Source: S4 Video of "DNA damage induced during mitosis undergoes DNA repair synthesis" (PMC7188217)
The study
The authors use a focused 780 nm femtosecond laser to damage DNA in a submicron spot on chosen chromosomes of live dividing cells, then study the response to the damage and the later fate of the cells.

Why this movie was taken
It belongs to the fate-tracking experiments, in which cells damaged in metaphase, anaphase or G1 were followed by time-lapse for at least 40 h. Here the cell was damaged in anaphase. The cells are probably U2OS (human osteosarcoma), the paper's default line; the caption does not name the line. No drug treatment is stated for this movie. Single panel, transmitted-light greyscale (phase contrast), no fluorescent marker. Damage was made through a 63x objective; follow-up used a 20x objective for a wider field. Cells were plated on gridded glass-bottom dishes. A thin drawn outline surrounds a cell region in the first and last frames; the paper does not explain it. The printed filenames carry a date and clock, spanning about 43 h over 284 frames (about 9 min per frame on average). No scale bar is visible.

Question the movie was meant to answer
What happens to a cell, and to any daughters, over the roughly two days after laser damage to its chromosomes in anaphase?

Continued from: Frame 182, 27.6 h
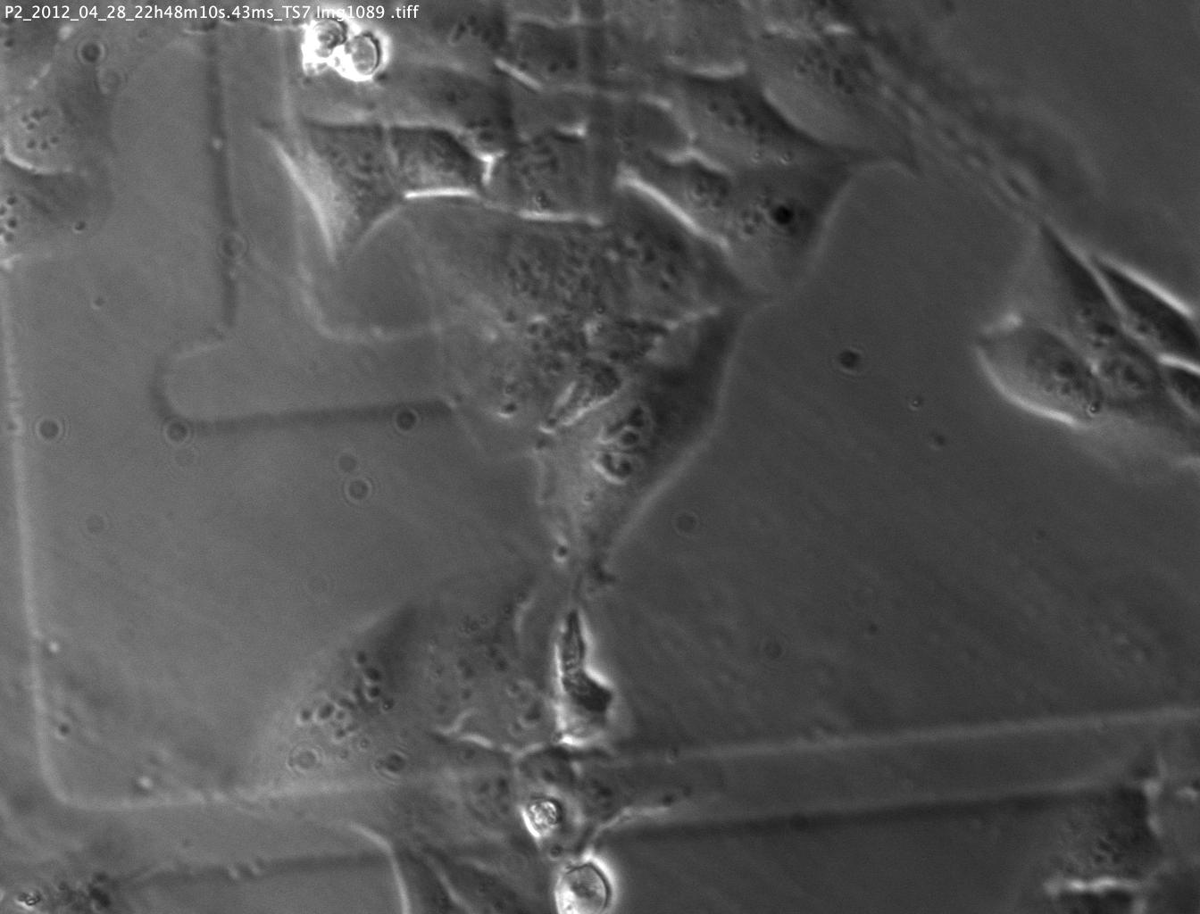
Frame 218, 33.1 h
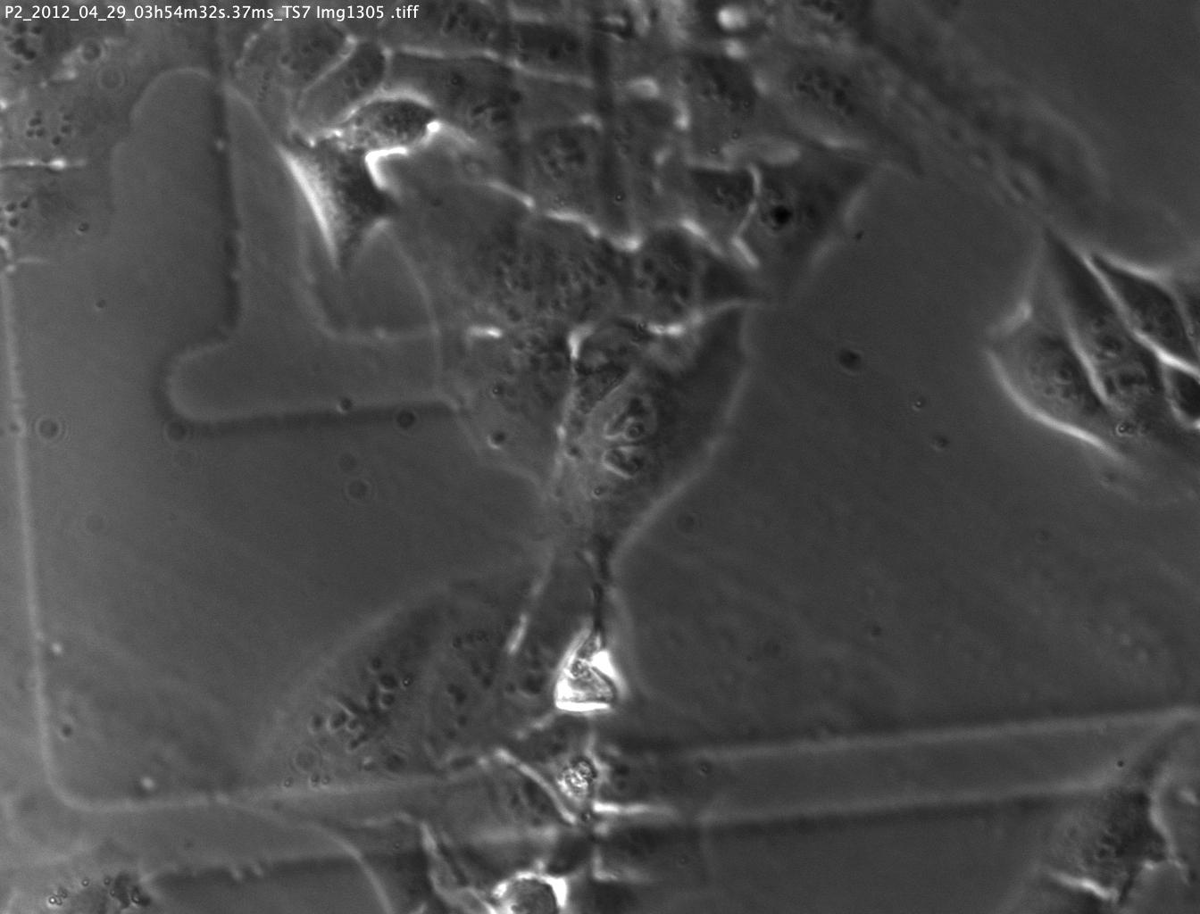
The target stays alive and in interphase through 03:54, about 33 hours after the movie began, without rounding for mitosis. A U2OS cycle usually lasts about a day or more, so a delay is becoming plausible but arrest is unproven. Its two nuclei persist, and the drawn outline that appears at 02:01 takes in both, supporting this binucleate body as the whole tracked cell. The neighbouring sheet's border along the target grows sharper and reaches down toward the cells below, probably as that sheet keeps spreading. The small cell at the island end keeps its own rounded nucleus and dark patch.

Neighbours complete divisions. The island pair flattens and elongates soon after 22:48 and has largely rejoined the sheet by 01:05. The round cell below cleaves by 23:07 into two bodies with a bright border between them, and both are flat by 23:44 with that border kept, the opposite of what the target's lobes did.

The wedge-shaped cell becomes strongly phase-bright by 23:44, then gradually shortens into a compact, wrinkled triangle on a long tether. More than seven hours of contraction without re-spreading makes death likelier. The crumpled remains persist but shrink and dim.

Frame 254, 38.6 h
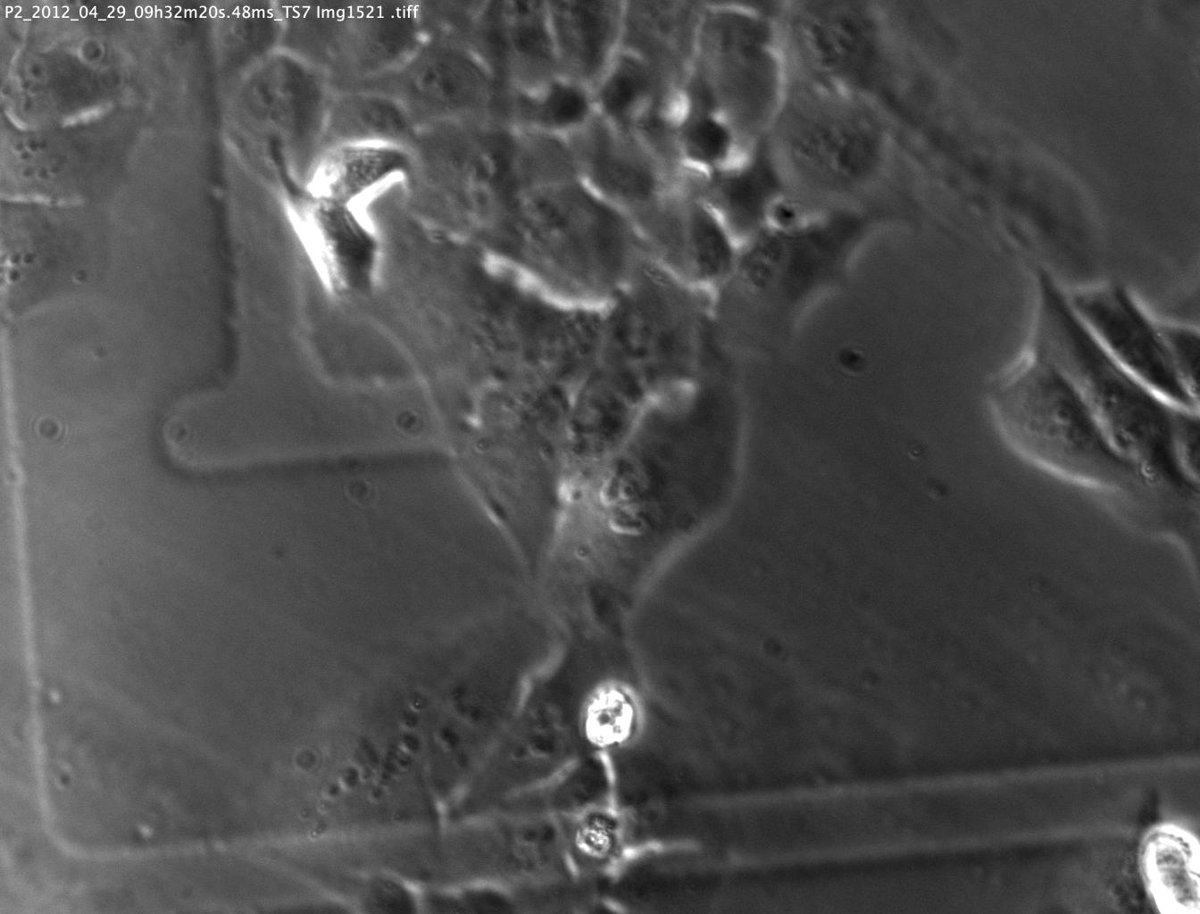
The target stays flat, alive and in interphase through 09:32, more than 38 hours after the movie began, with no mitotic rounding. Its two nuclei persist, while its upper edge against the neighbouring cells becomes a thicker, irregular ridge, probably ruffling or overlap. Conditions still allow division: a cell across the grid mark is round at 34.0 h, lobed at 34.9 h and no longer rounded by 35.8 h. Two island cells round up by 37.7 h and are replaced by small dark bodies that are probably flattening daughters. This makes a cell-cycle delay or arrest in the target more plausible. DNA damage signalling could hold it, and so could failed cleavage itself: extra centrosomes left by cytokinesis failure can activate p53 and p21 (PMC5287111). Unsynchronised neighbours are an imperfect control.

The wedge-shaped cell loses its upper tether by 35.8 h and becomes a bright, granular ball by 37.7 h, still linked by a thread to the remains below. Gradual collapse over many hours favours death, though late mitotic rounding is not excluded.

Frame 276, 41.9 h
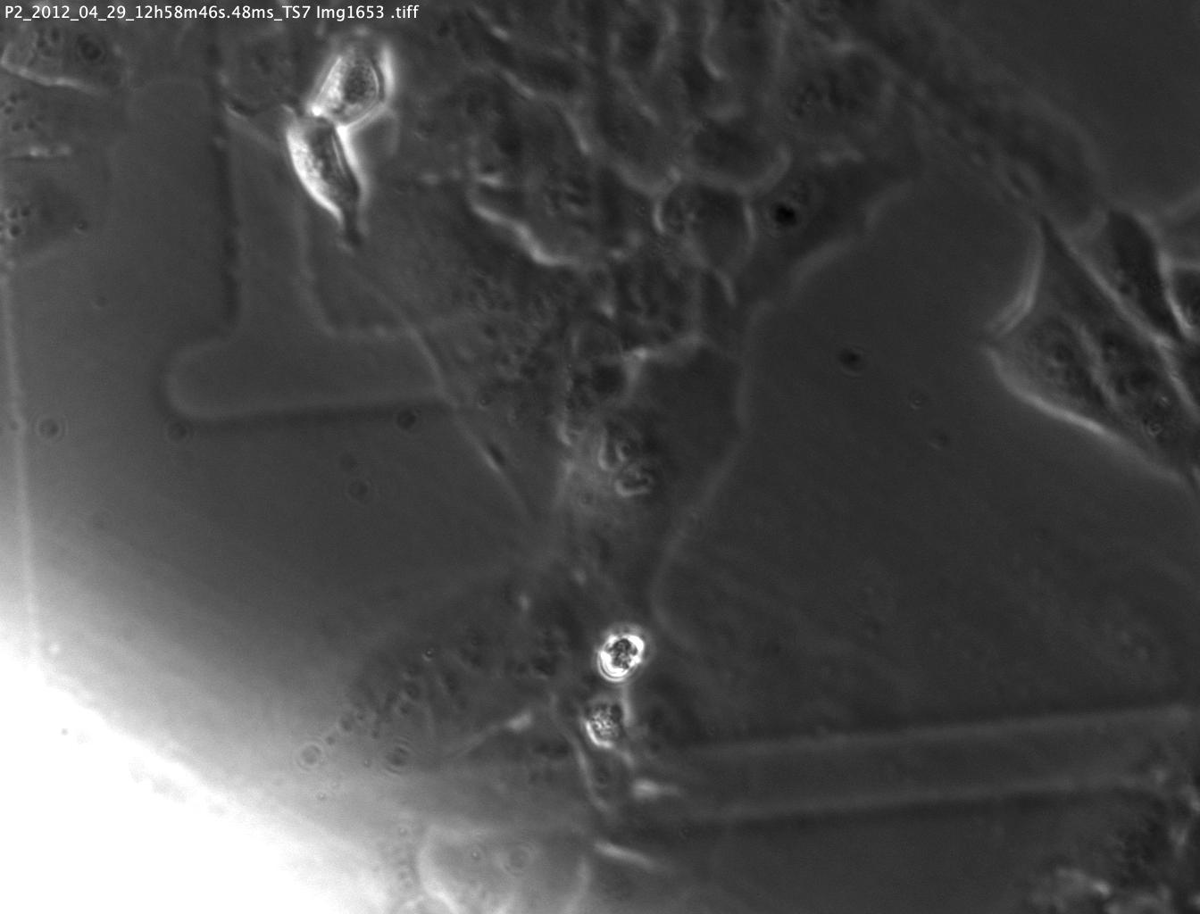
The target stays alive, flat and in interphase through 12:58, about 42 hours after the movie began, and keeps its two nuclei. Surviving longer than a typical U2OS cycle without rounding strengthens the case for delay or arrest, but the checkpoint state cannot be seen, nor whether its DNA has replicated. Its thick ridge against the neighbouring cells thins to a narrow border after 39.6 h, probably as ruffling or overlap subsides.

Neighbours stay active. The small dark island bodies are no longer distinct by 39.2 h, supporting re-flattening after division. A cell at the island's edge thickens into a bright oval by 39.6 h, becomes two bent pieces with blebbing surfaces by 40.2 h and fades into flatter tissue by 40.9 h, probably a division. The strongly phase-bright pair beside it stays contracted, its two bodies more distinct.

Below the target, the granular ball shrinks and draws toward the older remains as their thread shortens. More than four hours without cleavage or re-spreading further favours death.

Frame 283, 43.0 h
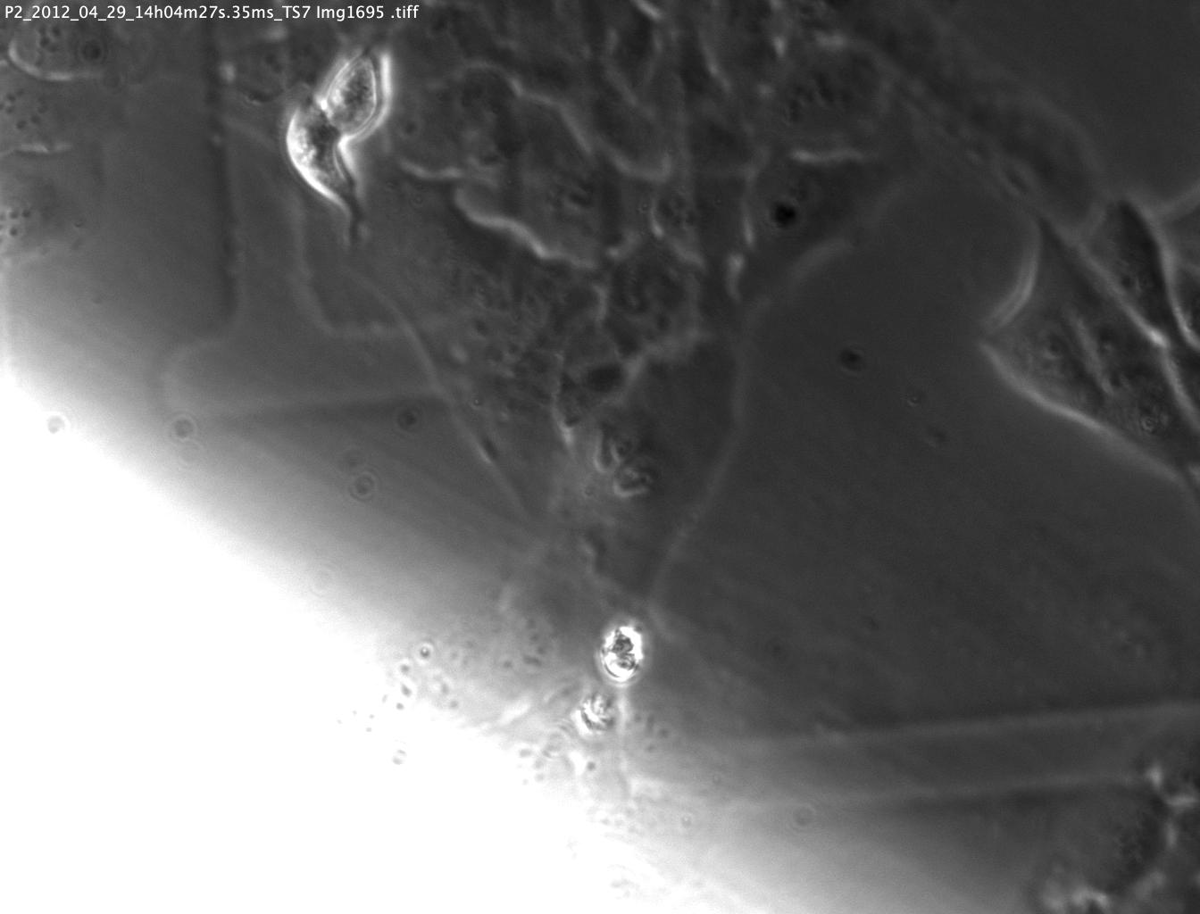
The target remains alive, flat and in interphase through 14:04, 43 hours after the movie began, with its two nucleolus-bearing nuclei unchanged and no rounding or blebbing. Near the end of the follow-up this fits a prolonged interphase in a binucleate cell, but not proven permanent arrest.

The neighbour's edge shifts slightly toward the target's nuclei, and the contact looks like an irregular diagonal ridge by 42.4 h. This probably reflects continued ruffling or overlap. Island cells keep remodelling their junctions: the rounded outline of one small cell near the free margin gradually breaks up as adjoining contacts straighten.

The strongly phase-bright pair stays contracted, its lower body bending into a crescent against its partner. Below the target, the granular ball neither cleaves nor re-spreads, further favouring death. Advancing glare hides the cells beneath it, so their disappearance is not evidence of loss.

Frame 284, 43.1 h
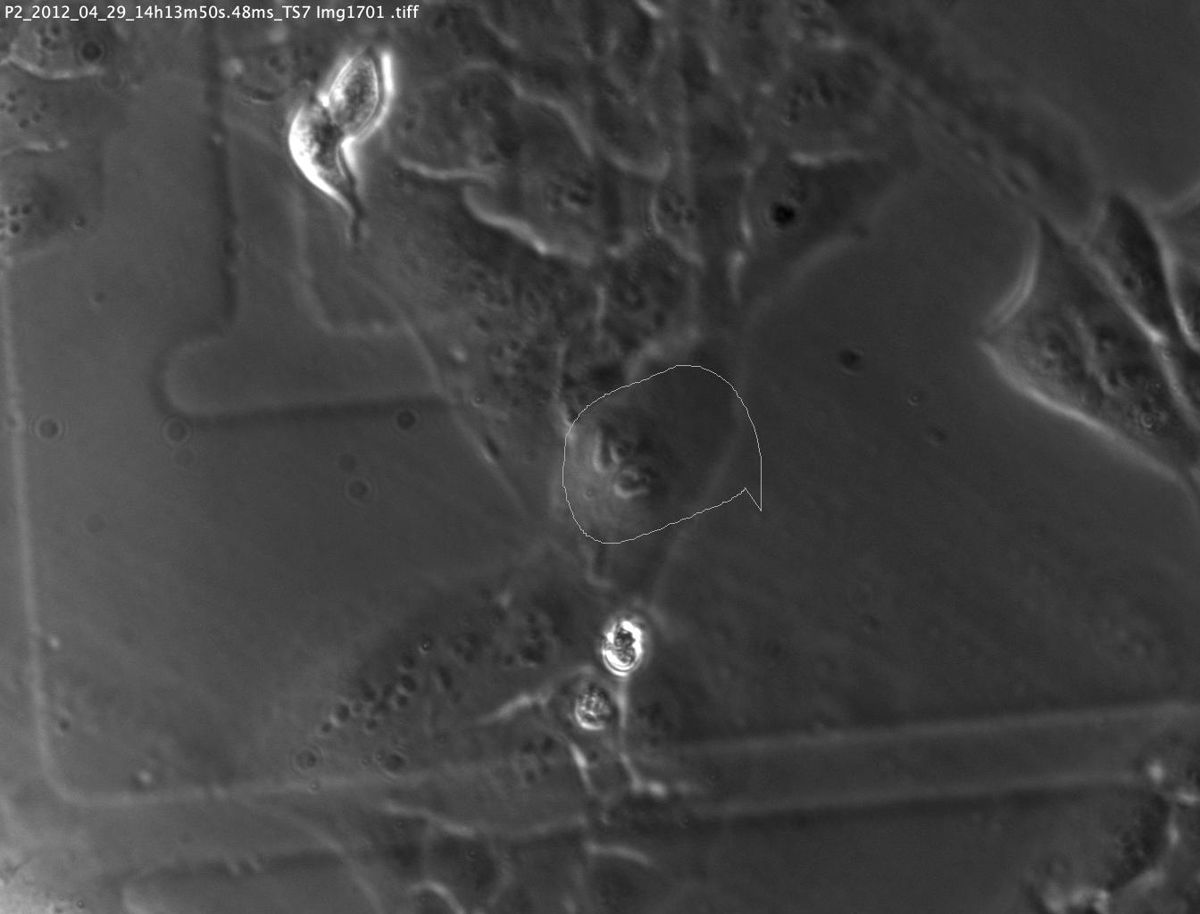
The target does not visibly change over these last nine minutes by the clock (14:04 to 14:13). It ends the movie alive, flat and in interphase, about 43 hours after the movie began. The drawn outline returns around its two nucleolus-bearing nuclei and a thin cytoplasmic sheet. A single outline around both nuclei, with no border between them, agrees with the early loss of the furrow: the damaged cell most likely ends as one binucleate cell, not as two daughters. Not dividing while neighbours did suggests a long delay or arrest, perhaps from persistent DNA damage signalling or from the failed cleavage itself. Permanence and DNA replication remain untested.

With the glare gone, the flat cell below the target is still present, its cytoplasm holding a row of dark, vesicle-like bodies, so it was hidden rather than lost. The granular ball and older remains neither re-spread nor cleave, again fitting dead material. The strongly phase-bright pair stays contracted.

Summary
The system is a colony of cultured tumour cells, one of which was laser-damaged in anaphase. Its furrow pinches it into two rounded lobes with a sharp border (0.3 to 1.1 h), but the border opens and by about 2.3 h the lobes are one continuous body, which fits furrow regression. That body re-spreads slowly, staying thick until about 13 h and flat by 16.8 h. Two abutting nuclei are faintly visible inside it by 4.9 h, show nucleolus-like bodies from about 6.5 h and persist to 43.1 h, with no border between them and no renewed rounding or death. A small cell at its island end is a separate neighbour, present from the first frame.

Undamaged neighbours divide meanwhile: one below the target forms two lobes at 15.4 h, an island cell at 27.6 h, and another below rounds with a plate-like dark bar and cleaves at about 28 h, keeping a border between its daughters. A slender cell below collapses into a granular ball.

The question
The movie largely answers it. The damaged cell survives, begins cleavage, most likely loses its furrow, and becomes one binucleate interphase cell that does not divide again during 43 h. The 0.3 to 2.3 h frames show the border disappear, and the outlines at about 31 h and at the end each enclose both nuclei. I hold this with high confidence; two daughters overlapping without any visible border for 40 h is the remaining alternative. In the paper's S3 movie, also of a cell damaged in anaphase, the daughters keep a bright border and an outlined one divides about 33 h after the start, so anaphase damage does not always end this way.

Neighbours divide in the same dish, so prolonged delay or arrest is plausible, but permanence, checkpoint activity and DNA replication are unseen. No undamaged or cytoplasm-irradiated anaphase cell is shown, so the movie alone does not prove that DNA damage caused the regression.

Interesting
1. The furrow forms before it fails, which points to late cytokinesis rather than furrow placement. In PtK2 cells, laser damage to chromosome tips in anaphase gave furrow regression in 12% (one tip) to 19% (several tips) of cells, whereas arm or cytoplasm hits did not (PMC2928297). Chromatin left in the cleavage plane is another possible cause. Confidence is high for two nuclei and failed cleavage, low for the cause. Image H2B and a membrane marker through cleavage, with arm, tip and cytoplasm targets.

2. The lack of a second mitosis could follow from DNA damage or from failed cleavage. Cytokinesis failure can activate p53 and p21 through extra centrosomes (PMC5287111), but other work argues against a general tetraploidy checkpoint (PMC554097). Confidence is moderate for a long delay, low for which route. Compare p53, p21 and EdU with cells made binucleate without DNA damage.

3. A large, nucleolus-rich neighbour stays round for at least 1.5 h, forms several lobes by about 21 h, then re-spreads as a sheet without clear borders (23.2 h). It may be a polyploid cell with multipolar spindles and failed cleavage. It was not the tracked target, so abnormal division here need not require deliberate damage. Confidence is moderate for abnormal mitosis. Label centrosomes, DNA and membranes.

4. The slender cell below the target contracts from about 25 h and becomes a granular ball beside older remains. This could be chance death, a failed mitosis or a bystander effect. Confidence is moderate for death, low for any link to the target. Use caspase and membrane-permeability reporters, and compare death rates with distance from targets and in sham-irradiated dishes.

